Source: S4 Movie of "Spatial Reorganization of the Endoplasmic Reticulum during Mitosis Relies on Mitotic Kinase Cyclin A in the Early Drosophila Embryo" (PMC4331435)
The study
The authors film living syncytial Drosophila embryos, in which many nuclei share one cytoplasm and divide in near synchrony just beneath the surface. They inject inhibitors, double-stranded RNAs or purified proteins to test how the cell-cycle machinery relates to the organisation of the ER.

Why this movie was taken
It tests interference with the APC/C, the machinery that targets mitotic cyclins for destruction. The embryo was injected before the filmed mitosis with purified dominant-negative UbcH10, which prevents proper degradation of cyclins A and B. Filming covers the period around mitotic entry (the caption says cycle 11, the matching figure legend cycle 10). Green is Pdi-GFP, a protein of the ER lumen; red is His2Av-RFP, a histone marking DNA. One panel, single-plane confocal, a field of many nuclei. One frame every 10 s for about 20 min; clock printed at top left; scale bar 5 µm.

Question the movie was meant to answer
How do the ER and the chromosomes behave over time when APC/C activity is inhibited?

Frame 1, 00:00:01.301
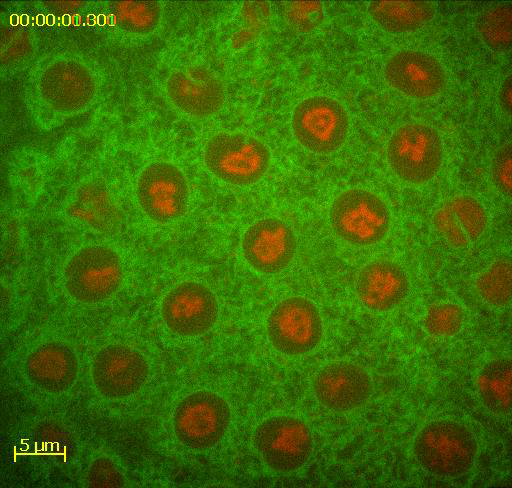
This is the syncytial Drosophila embryo, where nuclei share one cytoplasm and one continuous ER, whose outermost sheet forms each nuclear envelope. Cyclins A and B with Cdk1 drive mitotic entry. In normal syncytial divisions, ER gathers around the nuclei and spindle poles as mitosis proceeds, and the envelope opens mainly at the poles while membrane continues to wrap the spindle. The APC/C, working with the E2 enzyme UbcH10, then marks cyclins for destruction, allowing mitotic exit. Dominant-negative UbcH10 should keep cyclins high, so the test is whether ER and chromosomes enter mitosis normally, and whether either can leave it.

Most nuclei now appear to be in prophase: His2Av-marked chromatin has compacted into lobed or ring-like clumps inside a largely cleared nucleoplasm. The envelopes still keep ER out, since Pdi-GFP stops at smooth, round borders about 5 µm across. ER forms only a thin perinuclear rim and otherwise spreads as a mesh between nuclei, with no obvious accumulation at poles. A few nuclei, mostly peripheral, show diffuse histone signal, either because they lag or because the optical plane misses their condensed chromatin. Membrane clefts indent some nuclei, possibly at centrosomes, though no marker shows those here.

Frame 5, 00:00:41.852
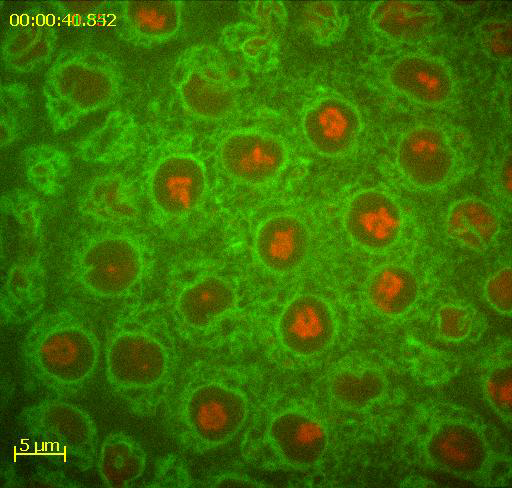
The ER begins to draw onto the nuclei, so raised cyclin levels have not blocked this early-mitotic step. Over 40 s the Pdi-GFP rim around most nuclei builds steadily into a sharper ring with strands and whorls outside it. The mesh between nuclei thins slightly at the edges of the field but stays dense in the centre, so collection has only started. In the uninjected embryo of the same study, ER gathers while chromatin is still diffuse, so here it seems late relative to condensation, although depth may contribute. Cdk1-driven changes in ER shape and its attachment to astral microtubules probably underlie the gathering, though neither is visible here. Nuclei whose chromatin stays in view gain rims too, so focus alone cannot explain it.

Envelopes still exclude lumenal ER, so no large opening is evident. Chromatin in central nuclei has tightened into compact, lobed masses, with no aligned plates yet. In several nuclei the His2Av signal shrinks to a spot just as an envelope cleft appears. Their chromosomes are probably leaving the optical plane, which now cuts nearer the centrosomes. That favours the focal explanation for the dim nuclei noted earlier, rather than a lag.

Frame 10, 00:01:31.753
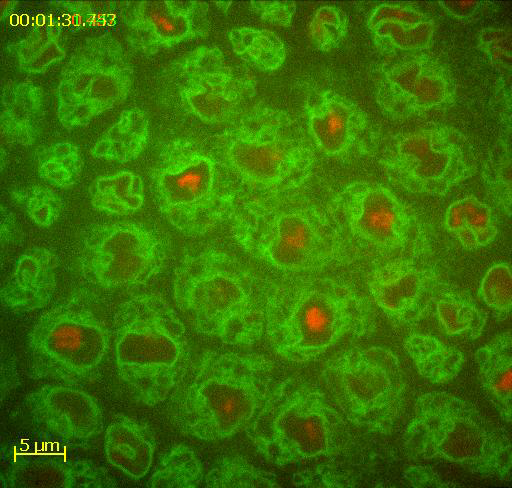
The embryo is moving from prophase toward prometaphase: ER keeps collecting on the nuclei while their envelopes lose their round shape. Pdi-GFP now forms thick collars of layered, looping membrane. The cytoplasm between nuclei empties first toward the edges of the field, where it forms dark lanes; between the central nuclei the mesh is still largely in place, so clearing is under way rather than complete. Several smooth nuclei buckle over about 20–40 s, and their indentations then deepen, often under the densest ER. Growing astral microtubules probably push on the envelope as Cdk1 weakens the lamina; in other fly embryos the ER envelope indents at the spindle poles at envelope breakdown [PMC9671068], but no marker here tests this.

Most nuclei still exclude lumenal ER and keep a faint His2Av haze, so complete breakdown is unlikely, though small polar openings could be missed. Chromatin that stays in view has tightened into a single compact clump, without a clear metaphase plate. Elsewhere it fades as shrinking, folded profiles appear, more likely from a shifting optical plane than from DNA decondensing. Entry still looks broadly normal; this interval cannot yet test exit.

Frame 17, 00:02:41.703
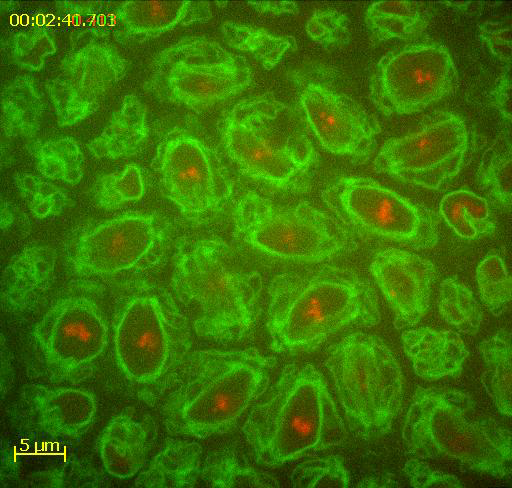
The nuclei have moved into prometaphase: most ER leaves the shared cytoplasm and is remodelled into spindle-shaped enclosures. Dark lanes open between the central nuclei mainly from about 01:40 to 02:10, so clearing reaches the field's centre later than its edges. The buckling resolves mostly over about 30 s: indented outlines relax into smooth ovals wrapped in stacked, lengthwise Pdi-GFP layers. One lower-left nucleus, squashed flat between two dense ER caps, re-extends toward those caps, so its long axis turns by about a right angle. This strengthens the idea that the indentations marked centrosomes: spindle microtubules probably entered there and stretched the envelope along the new axis, though neither is labelled.

Nucleoplasmic His2Av haze fades in several nuclei, consistent with envelopes becoming permeable, while lateral ER stays in place. Chromosomes sit as small, uneven clumps near mid-spindle, some forming short bars across the long axis, which suggests congression rather than finished plates.

No sister separation is evident. A right-hand nucleus remains cleft with lobed chromatin and may lag; the small convoluted peripheral profiles may be off-centre slices. Spindle assembly thus proceeds with APC/C inhibited.

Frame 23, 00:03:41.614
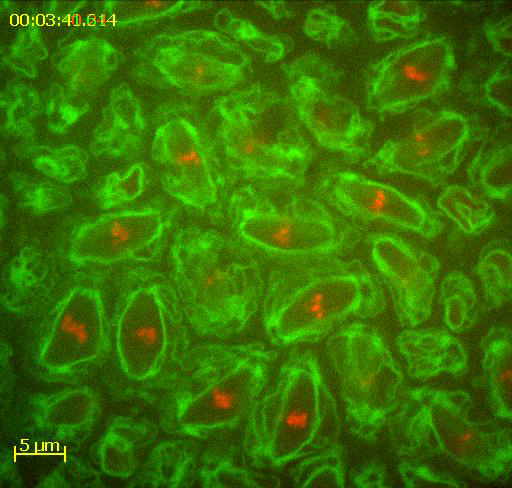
The embryo is progressing from prometaphase toward metaphase: spindles lengthen inside their ER enclosures while chromosomes gather near the middle. Pdi-GFP outlines become narrower and more angular in many nuclei. The rounded lower-left one stretches into a tapered shape mostly within 30 s, and the upper-right one follows more gradually. Microtubules pushing along the spindle axis probably drive this, with ER held along the sides, although tubulin is unlabelled.

His2Av-marked chromosomes condense into short bars across several spindles, most clearly in a right-of-centre nucleus early on and in a bottom nucleus by about 50 s. This suggests kinetochore attachments are balancing pole-directed forces, though some plates remain ragged. Two spots in one right-hand spindle lie roughly across its axis, so they are not convincing sister separation.

The cleft right-hand nucleus loses histone signal and folds as others did, so I cannot tell whether it truly lags. No anaphase is visible, but the plates are too new to demonstrate arrest.

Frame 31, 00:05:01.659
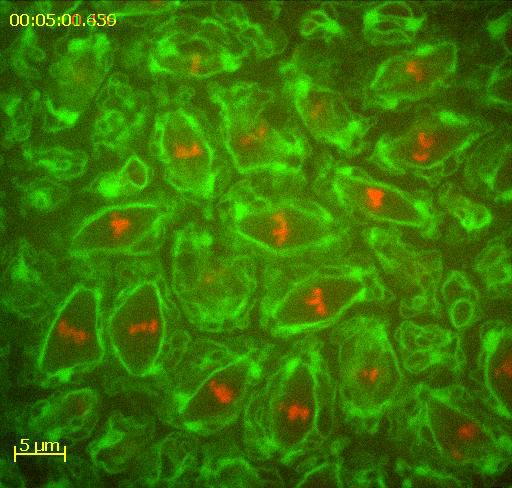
The embryo has reached metaphase and is holding there, while ER reorganises toward the spindle poles. Pdi-GFP gathers into dense patches at the tapered ends of several enclosures: the uppermost spindle builds a knot at each end mostly after about 04:10, and the right-hand spindles gain similar caps more gradually. Lateral layers become thinner and smoother. Astral microtubules probably draw or retain membrane at centrosomes, as is known for normal fly mitosis, so polar ER accumulation proceeds despite APC/C inhibition.

Chromosomes are better congressed. The oval lower-left spindle turns its clump into a thin bar across the long axis, and the central one does likewise. Other plates remain lobed, and paired masses in the right-hand and bottom spindles lie across the axis, so they show uneven alignment rather than anaphase.

Over 80 s no plate splits poleward. That fits stabilised cyclins, and perhaps securin if APC/C inhibition is broad, but a longer hold is needed to establish arrest.

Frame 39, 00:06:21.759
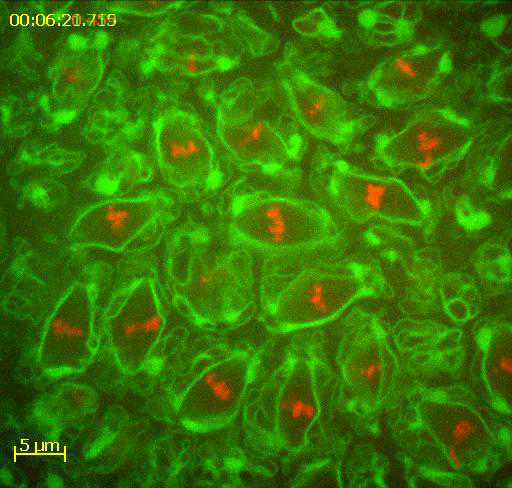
The spindles remain held in metaphase while ER at their poles compacts further, so the two behaviours are beginning to separate: chromosomes stall, but ER keeps reorganising. Over 80 s, patchy Pdi-GFP caps gradually condense into discrete, rounded knots, clearest at the lower pole of the left-of-centre spindle and around the top and upper-right spindles. Attachment of ER to astral microtubules, sustained by high Cdk1 activity, could keep gathering membrane there. In other fly embryos polar ER needs astral microtubules but forms largely without dynein [PMC6932760], so motor transport by dynein is a less likely cause. Lateral ER still encloses the spindles, with no sign of ER closing around separate daughter chromosome sets.

No His2Av plate splits poleward. The upper-right clump sharpens into a narrow bar, but many others stay lobed, and the central one looks broader. In the lower-left oval, chromatin shifts along the plate toward one side wall; at lower right, a thin strand reaches the enclosure's edge. Both run mainly across the probable spindle axis, suggesting imperfect alignment rather than anaphase. The longer hold strengthens the case for arrest without yet proving it.

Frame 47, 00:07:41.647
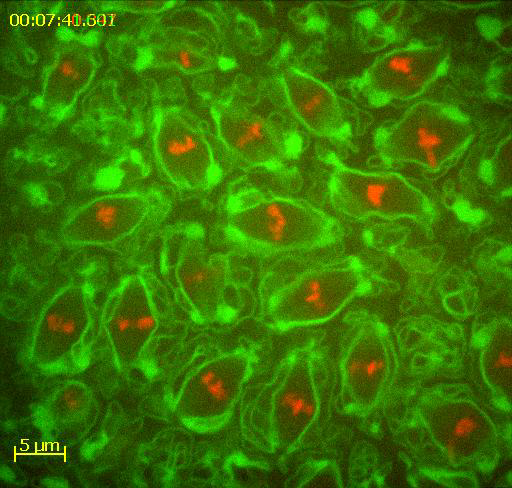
The spindles stay in metaphase while ER gathering at their poles continues strongly. Plates have been visible for more than 2.5 min without sister separation. In the uninjected embryo of the same study, anaphase follows compaction of chromatin into lobed clumps by about 3 min, whereas here chromatin was already compact more than 7 min ago, so arrest is the best reading. ER has not returned to an interphase mesh either. Polar Pdi-GFP knots become larger and brighter, the area of dense ER patches growing by roughly half over this interval, while lateral membrane still encloses the spindles. The central spindle's left pole and a compact mass near the right edge gain most clearly. Membrane recruitment therefore outlasts the normal time of anaphase, as expected if stabilised cyclins keep Cdk1 active.

Chromosomes still shift within plates. In the lower-left oval, the plate gradually thins at its middle, leaving a mass near each side wall. That gap opens across the spindle axis, so it is not anaphase; chromosomes may be spreading sideways around a central microtubule bundle, or the optical plane may be cutting a ring-shaped plate. The lower-right strand fades late, by retracting or leaving focus. The dim spindle left of centre gains clearer ER walls while its chromatin stays faint, probably because the plane moved through it.

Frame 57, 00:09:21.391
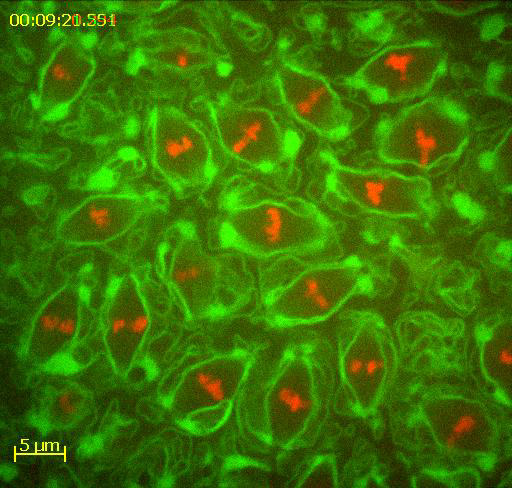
The embryo stays arrested in metaphase: more than four minutes after plates were first clear, no sister sets have moved poleward and no interphase ER mesh has reformed. Stabilised cyclins probably keep Cdk1 active, while retained securin could hold sisters together, though neither is measured here.

Attachments still seem dynamic. The central plate evens into a smoother bar by about 08:30, and the spindle above it and slightly to the left gains a longer plate, although focus may contribute. The lower-right vertical spindle now shows two masses, like the lower-left oval, again separated across the axis. That repeat favours a ring-like plate cut in section over anaphase.

Pdi-GFP knots mostly persist, with one pole of the far-left spindle becoming denser and a few others dimming. Below the bottom-centre spindle, a thick ER crescent gradually opens from about 08:10 into a lens bounded by two membranes. Layered sheets have probably separated, letting cytoplasm between them, or the plane has shifted. ER therefore remodels locally within a stable mitotic arrangement.

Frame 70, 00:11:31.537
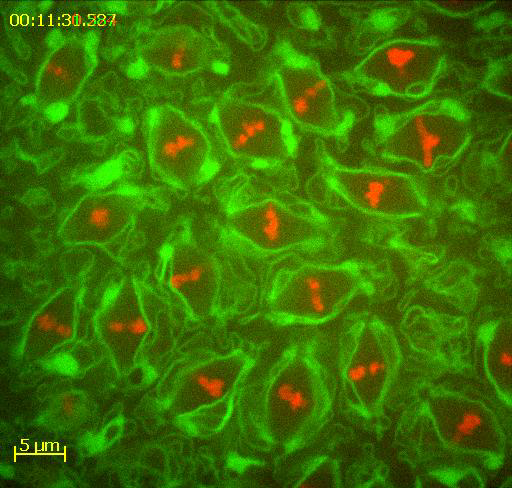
The embryo remains arrested in metaphase, now about 6.5 min after clear plates appeared: no sister sets move poleward and no envelopes re-form around chromosomes, consistent with Cdk1 staying active and cohesion being retained. The arrested spindles are not static, though. His2Av-marked plates spread along the equator: in the spindle at upper right, chromatin gradually lengthens until it nearly spans the ER enclosure, and its left neighbour's plate resolves, mostly after about 10:20, into a dense mass with a thin arm reaching the side wall. Prolonged arrest may loosen chromosome alignment, but a shifting focal plane could also contribute, since the dim left-of-centre plate brightens into a clear bar.

Polar ER has passed its peak and begins to disperse: the field holds about 49 compact Pdi-GFP patches at the start of this interval and about 40 at its end, most lost after 10:30. The central spindle's left knot becomes diffuse, whereas other knots persist or merge. Membrane exchange is probably shifting toward loss at the poles; this is not mitotic exit, because lateral ER still encloses every well-resolved spindle. A small ER loop also appears inside the top-right enclosure, so membranes keep folding locally.

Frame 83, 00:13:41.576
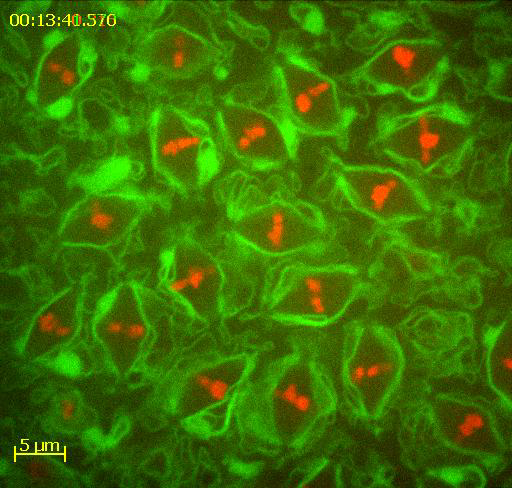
The embryo is still arrested in metaphase, about 8.5 min after clear plates appeared. No sisters separate, and ER neither encloses chromosomes nor returns to an interphase mesh, so high Cdk1 activity and retained cohesion remain the likely explanation.

The spindle poles, however, are losing ER: compact Pdi-GFP patches fall from about 40 to 34, with the right-of-centre and lower-central spindles losing theirs almost completely. Most ER enclosures are also slightly shorter along the spindle axis than at 09:21. Spindles may be contracting as membrane leaves the poles, although neither microtubules nor centrosomes are labelled.

Elsewhere membranes unfold locally. At the central spindle's upper-left shoulder, blurred ER resolves into a fan of separate folds that converge near the pole, suggesting that stacked sheets spread apart while anchored there. In the spindle above and to its left, one polar mass instead enlarges and acquires a looped end beside the side wall, mostly in the last 20 s. Faint histone signal emerging in a formerly empty right-hand profile shows that focus contributes to some changes.

Plates also keep reshaping: that upper-left neighbour's clump stretches into a bar toward the wall, and the spindle right of centre extends a short arm. Both lie mainly across the spindle, so chromosomes are spreading along the equator, not segregating.

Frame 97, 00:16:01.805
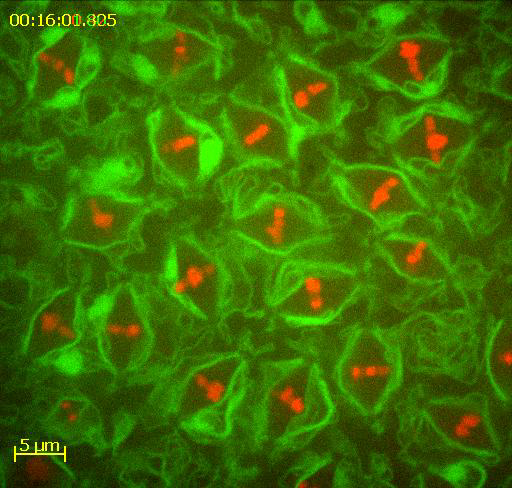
The embryo remains arrested, now about 11 min after clear plates appeared. No convincing poleward movement occurs and no ER closes around chromosomes, so the mitotic state still looks stable, probably through persistent Cdk1 activity and cohesion. The nearest exception is a small profile at bottom left, whose dim chromatin bar resolves after about 14:50 into two spots that reach about 1.3 µm apart; its poles are not in view, so this could be equatorial spreading.

The formerly empty right-hand profile resolves, mostly between 14:30 and 15:40, into a walled spindle with a compact plate. It matches its neighbours, so its earlier dimness reflected depth rather than a different cell-cycle state.

Chromosomes keep rearranging along the equator. The upper-right clump extends an arm toward the side wall, the lower-right vertical spindle's chromatin becomes a three-lobed row, and the spindle above and left of the central one tightens its lobes into a smooth bar by about 14:50.

Polar ER continues to disperse overall: compact Pdi-GFP patches fall from about 34 to 27. The looped mass beside the upper-left spindle fills in against this trend, while the knot between its two right-hand neighbours rounds up by 14:30, then spreads into strands. ER enclosures shorten further, to about 7.8 µm between end walls. Spindle poles are thus being remodelled without mitotic exit.

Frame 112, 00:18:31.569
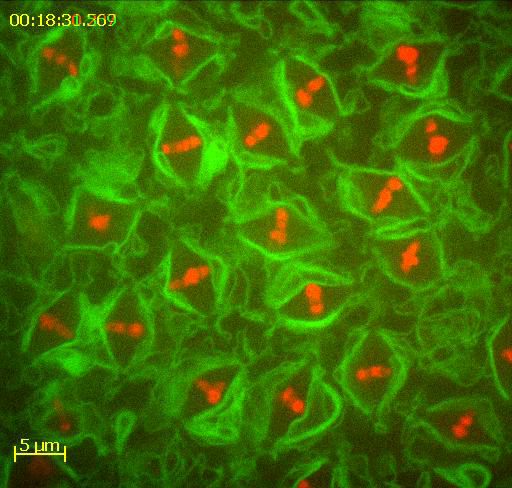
The embryo remains arrested, about 13.5 min after clear plates appeared: lateral ER still walls each spindle and no well-resolved plate separates poleward, so spindle state is holding, presumably through undegraded cyclins. In the bottom-left profile, the two chromatin spots drift to about 2.3 µm apart by 17:00 and then stop. Such slow, limited movement is unlike the rapid anaphase of the uninjected embryo, and the darker spindle interior later lies sideways to the line joining them, so equatorial spreading is more likely, though cohesion loss there is not excluded.

Polar ER keeps loosening. The formerly looped Pdi-GFP mass beside the upper-left spindle draws out gradually into a strand-edged, star-like body, the left-of-centre spindle loses its bright left cap by about 17:20, and the mass above the far-left spindle becomes diffuse. Between the paired lower-left spindles, ER instead draws into an X-shaped junction by 16:50. Membrane may be spreading from poles as astral organisation changes. Axial drift is a weaker explanation, because plates and thin lateral walls stay sharp.

The central spindle's fan of folds also simplifies, while a strand joins its left shoulder to neighbouring ER after about 17:20. Chromosomes keep shuffling: the far-left clump loses its arm, and the upper-left neighbour's bar lengthens across its spindle.

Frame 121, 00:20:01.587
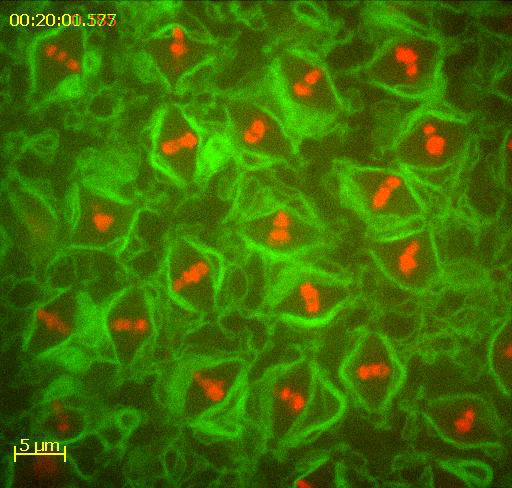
The embryo is still arrested in metaphase about 15 min after clear plates appeared: no well-resolved chromosome set has moved poleward and no interphase ER mesh has returned. ER and chromosomes thus entered mitosis but neither left it while APC/C was inhibited, consistent with ER exit needing cyclin destruction, although Cdk1 activity is not measured here.

Polar ER keeps loosening: about 16 compact Pdi-GFP patches remain of 24 at 18:31, leaving broader, hazier sheets. The star-like mass beside the upper-left spindle opens into a paler, hollow body by about 19:40, probably as its packed membranes spread apart. The X-shaped lower-left junction broadens and the upper spindle's lower pole fills with hazy ER, mostly in the last 20 s. Several plates thicken at the same moment, so a small focal shift probably contributes to those last changes. ER enclosures have almost stopped shortening, at about 7.6 µm between end walls.

Chromosomes still rearrange locally: the forked clump in the bottom-left-of-centre spindle compacts into a mass with one arm by 19:20. The central plate's two lobes remain aligned across its spindle, so this is not anaphase.

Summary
In syncytial embryos, neighbouring nuclei share one ER, which Cdk1-cyclin activity reshapes for mitosis. Here nuclei began in prophase, with condensed chromatin inside envelopes that excluded Pdi-GFP. ER left the cytoplasm between nuclei, first at the field's edges and in the centre mainly after about 01:40, and wrapped the nuclei in layered membranes by 02:41. The envelopes buckled, then became spindle-shaped enclosures, probably as astral and spindle microtubules pushed in, though tubulin was unlabelled. Chromosomes congressed from about 03:41 and formed plates by about 05:00, while ER gathered into polar caps and knots that kept building until about 09:20. For about 15 min no well-resolved sister sets separated, no ER closed around chromosomes and no interphase mesh returned. The arrest was dynamic: chromosomes shuffled along the equator, membrane sheets folded and spread, polar knots dispersed from about 10:30 onward, and most ER enclosures gradually shortened. Stabilised cyclins probably kept Cdk1 active, and retained securin could have kept sisters together; neither was measured.

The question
With APC/C inhibited, ER and chromosomes both enter mitosis and neither leaves it. Entry is shown from 00:00:01 to 02:41, polar ER accumulation with metaphase plates from 05:01 to 09:21, and sustained arrest at 13:41 and 20:01, when lateral ER still walls the spindles and all resolved plates remain unsegregated. In the study's uninjected embryo (S1 movie), anaphase follows plates within about 1.5–3 min and polar ER knots largely vanish about 4 min after anaphase begins, so the hold is far beyond normal. Other work likewise uses dominant-negative UbcH10 to arrest fly embryos in metaphase [PMC9671068]. The movie answers the descriptive question clearly. It answers the mechanism only partly: the result fits ER exit requiring cyclin destruction, but there is no control-protein injection, Cdk1 or cyclin readout, or separation of cyclin A from cyclin B. ER exit might instead depend on another APC/C target or on anaphase itself.

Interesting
1. Polar ER disperses without chromosome exit: compact Pdi-GFP patches fall from about 49 at 09:21 to 34 at 13:51 and 16 at 20:01. Thin lateral walls keep their contrast and plates brighten meanwhile, so focus alone is an unlikely cause. Astral microtubules may be weakening, or Cdk1 may be falling slowly; polar ER in fly embryos depends on astral microtubules and largely not on dynein [PMC6932760]. Fairly sure of the loss, unsure of the cause. Test with z-stacks, labelled microtubules and a Cdk1 sensor.

2. Six of seven measured ER enclosures shorten along the spindle axis by about 10–18% between 07:41 and 20:00 (mean of all seven 8.7 to 7.6 µm), mostly from 09:21 to 16:01, alongside the loss of polar ER. Disrupting pole-proximal ER in UbcH10-arrested embryos makes spindles shorter [PMC9671068], so the two changes may be linked, in either direction. Moderate confidence, since tilt could contribute and walls are not poles. Test by measuring pole-to-pole distance in 3D with centrosome and tubulin markers.

3. Chromatin often resolves into two or three rounded masses across the spindle, and in one bottom-left profile two spots drift about 2.3 µm apart. This may be a ring-shaped plate cut in section, continued compaction, or partial loss of cohesion, which long metaphase holds can cause in other cells [PMC3149067]. The arrangement is clear, the cause uncertain. Test with 3D imaging of centromere and kinetochore markers, plus stabilised securin.

